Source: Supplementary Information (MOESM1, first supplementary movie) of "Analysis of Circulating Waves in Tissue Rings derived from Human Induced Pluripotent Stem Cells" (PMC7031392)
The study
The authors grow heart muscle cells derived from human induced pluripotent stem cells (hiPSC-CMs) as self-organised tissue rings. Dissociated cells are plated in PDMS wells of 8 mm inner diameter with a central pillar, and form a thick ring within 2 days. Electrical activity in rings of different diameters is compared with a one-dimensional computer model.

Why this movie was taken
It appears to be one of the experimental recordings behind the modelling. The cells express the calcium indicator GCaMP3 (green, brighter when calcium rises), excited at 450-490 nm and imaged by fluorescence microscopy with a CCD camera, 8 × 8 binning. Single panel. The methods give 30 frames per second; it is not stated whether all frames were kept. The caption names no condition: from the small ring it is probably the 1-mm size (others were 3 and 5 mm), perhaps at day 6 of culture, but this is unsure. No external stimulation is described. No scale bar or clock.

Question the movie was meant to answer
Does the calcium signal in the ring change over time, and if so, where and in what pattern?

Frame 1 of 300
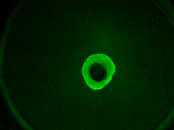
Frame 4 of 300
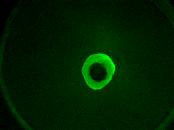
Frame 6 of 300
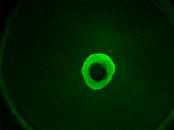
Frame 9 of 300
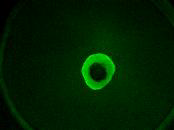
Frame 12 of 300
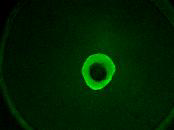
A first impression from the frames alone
One wave circulates in a very small ring, which implies an extremely short wavelength and very slow conduction. The frames show one GCaMP3 crest completing a lap in about 11.5 frames, always in the same order. At 30 frames per second and the estimated ring size, a mid-wall path near 3.6 mm is covered at about 0.9 cm/s. For re-entry, conduction speed times refractory period must be shorter than the path, so each cell has to recover in under 0.38 s. The notes cite about 2 cm/s for re-entry in comparable rings, with smaller rings slower. The open point is whether this speed reflects firing into partly recovered tissue, weak coupling, or immature, partly depolarised cells. It could mark a lower size limit for stable re-entry in human tissue.

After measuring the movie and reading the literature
Slow circling calcium wave in tiny heart-cell ring
One calcium wave circles a ring of human stem-cell-derived heart cells about 1 mm across every 0.38 seconds, at roughly 1 cm per second; the authors had already reported that this is their slowest ring size, but in these three movies (one ring per size) the slowest ring is also the one with the longest pause between beats, which fits poorly with their explanation.

What cannot be tested comes first: there is one ring of each size, no voltage recording, no slow-paced control and no second 1-mm ring. The cause of the slow conduction is therefore inferred.

What is seen is clear. In the one small ring, 24 of 24 sectors share a period of 11.506 frames and the phase winds once round. Sector brightness swings by 11.6% while the whole-ring mean moves 0.8%. This is a circulating wave, not a flash or a pacemaker with colliding fronts. At the stated 30 frames per second a lap takes 384 ms.

Taking the outer rim as the 8-mm well gives 43.4 um per pixel, which also makes the other rings 2.85 and 4.97 mm inside, as expected. The midline is 3.65 mm and the mid-wall speed 0.95 cm/s, close to the first reader's 0.9. One number hides a spread from 0.61 cm/s at the inner edge to 1.26 at the outer, and the front turns roughly like a spoke.

The finding is mostly published. The source paper maps one wave in a 1-mm ring, predicts about 1.2 cm/s, says it is the slowest case and blames incomplete recovery. The companion paper plots measured speeds for 1-, 3- and 5-mm rings and gives about 2 cm/s with re-entry against 5.93 without. "Extremely short wavelength" is too strong: wave spacing is 4.82 and 5.39 mm in the larger rings. No smaller ring tests a size limit.

One wrinkle remains. Cells that conduct slowly for want of recovery should have the shortest interval between beats. Across three rings the order is reversed: cycles of 384, 351 and 332 ms go with 0.95, 1.37 and 1.62 cm/s. Calcium rest time, a proxy for recovery, is also longest in the slow ring: 110, 87 and 80 ms. The model's spacings run the other way, about 265, 365 and 400 ms by eye. Its weaker-coupling curve does give about 0.95-1.0 cm/s at the interval expected here, so weaker coupling or lower excitability in this ring is my first choice, at 45%, and thick curved walls my second.

Against this reading: calcium transients are slightly longer in the small ring, calcium is not voltage, the rings differ in wave number as well as size, and ordinary variation between preparations could produce the order. I score the main finding low because it is already in the source paper.

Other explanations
(1) Incomplete recovery alone makes the smallest ring slowest (the paper's and first reader's leading idea), 20%. For: general rate slowing. Against: cycle length and calcium rest time rank the opposite way in 3 of 3 rings. Not excluded: calcium is only a proxy for voltage recovery, and calcium transients are slightly longer here (CaD80 274 against 264 and 252 ms). 
(2) Thick-wall, high-curvature geometry, 30%. For: wall about 0.37 mm against inner radius about 0.39 mm; spoke-like front; outer-edge speed 1.26 cm/s is close to the 3-mm ring's 1.37. Against: light scatter blurs the wall, only the surface is seen, and the 3-mm against 5-mm difference (1.37, 1.62) is not explained. 
(3) Wrong scale or frame rate, 5%. Scale is cross-checked; the frame rate is the methods value and agrees with the roughly 300-ms colours of the activation map, but there is no clock. If frame rate differed between movies the ranking would change. 
(4) Pacemaker plus collision: excluded, because phase winds once continuously.

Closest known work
PMC7070090 (companion, opened; its figures not viewable) is nearest: Fig. 2c,d plot measured beat rate and speed with one wave for 1-mm (n=4), 3-mm (n=12) and 5-mm (n=10) rings; speed rises with diameter. Same measurement; the exact 1-mm value is not in the text I read. Left as new: only that, across these three movies, cycle length ranks opposite to the recovery explanation. Partly in line, its text gives 2.40 Hz for one and 3.30 Hz for two waves (3-mm rings are its stated standard). 
PMC7031392 (source, opened): same ring size, wave and mechanism; speed simulated (about 1.2 cm/s). 
PMC4585316 (passages opened): murine stem-cell-derived strands at 5.5 cm/s, modelled as mainly weak coupling; straight strands under steady pacing. 
PMC10850789 (passages opened): the group's later planar loop; no size-speed result in those passages. 
PMC6946709 (abstract only): ring-shaped engineered heart tissues.

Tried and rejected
First masks for movies 2 and 3 were broken (inner diameter near 0) and those speeds were discarded (movie 3 also); replaced by half-maximum radial profiles. Path choice tested: with mid-wall, outer-edge or nominal pillar perimeter the small ring stays slowest (mid-wall 0.95 against 1.37 and 1.62; nominal 0.82 against 1.34 and 1.58; outer edge 1.26 against 1.47 for the 3-mm ring). Involute front of constant speed round the hole: not supported, synthetic control detected. Bleaching, duplicated frames, saturation, whole-field flicker: none explains the wave. Lower size limit for re-entry: untestable, no smaller or failed ring. "Extremely short wavelength": spacing 3.65 mm is only 24-32% below 4.82 and 5.39 mm, and spacing is only an upper bound on the refractory wavelength.

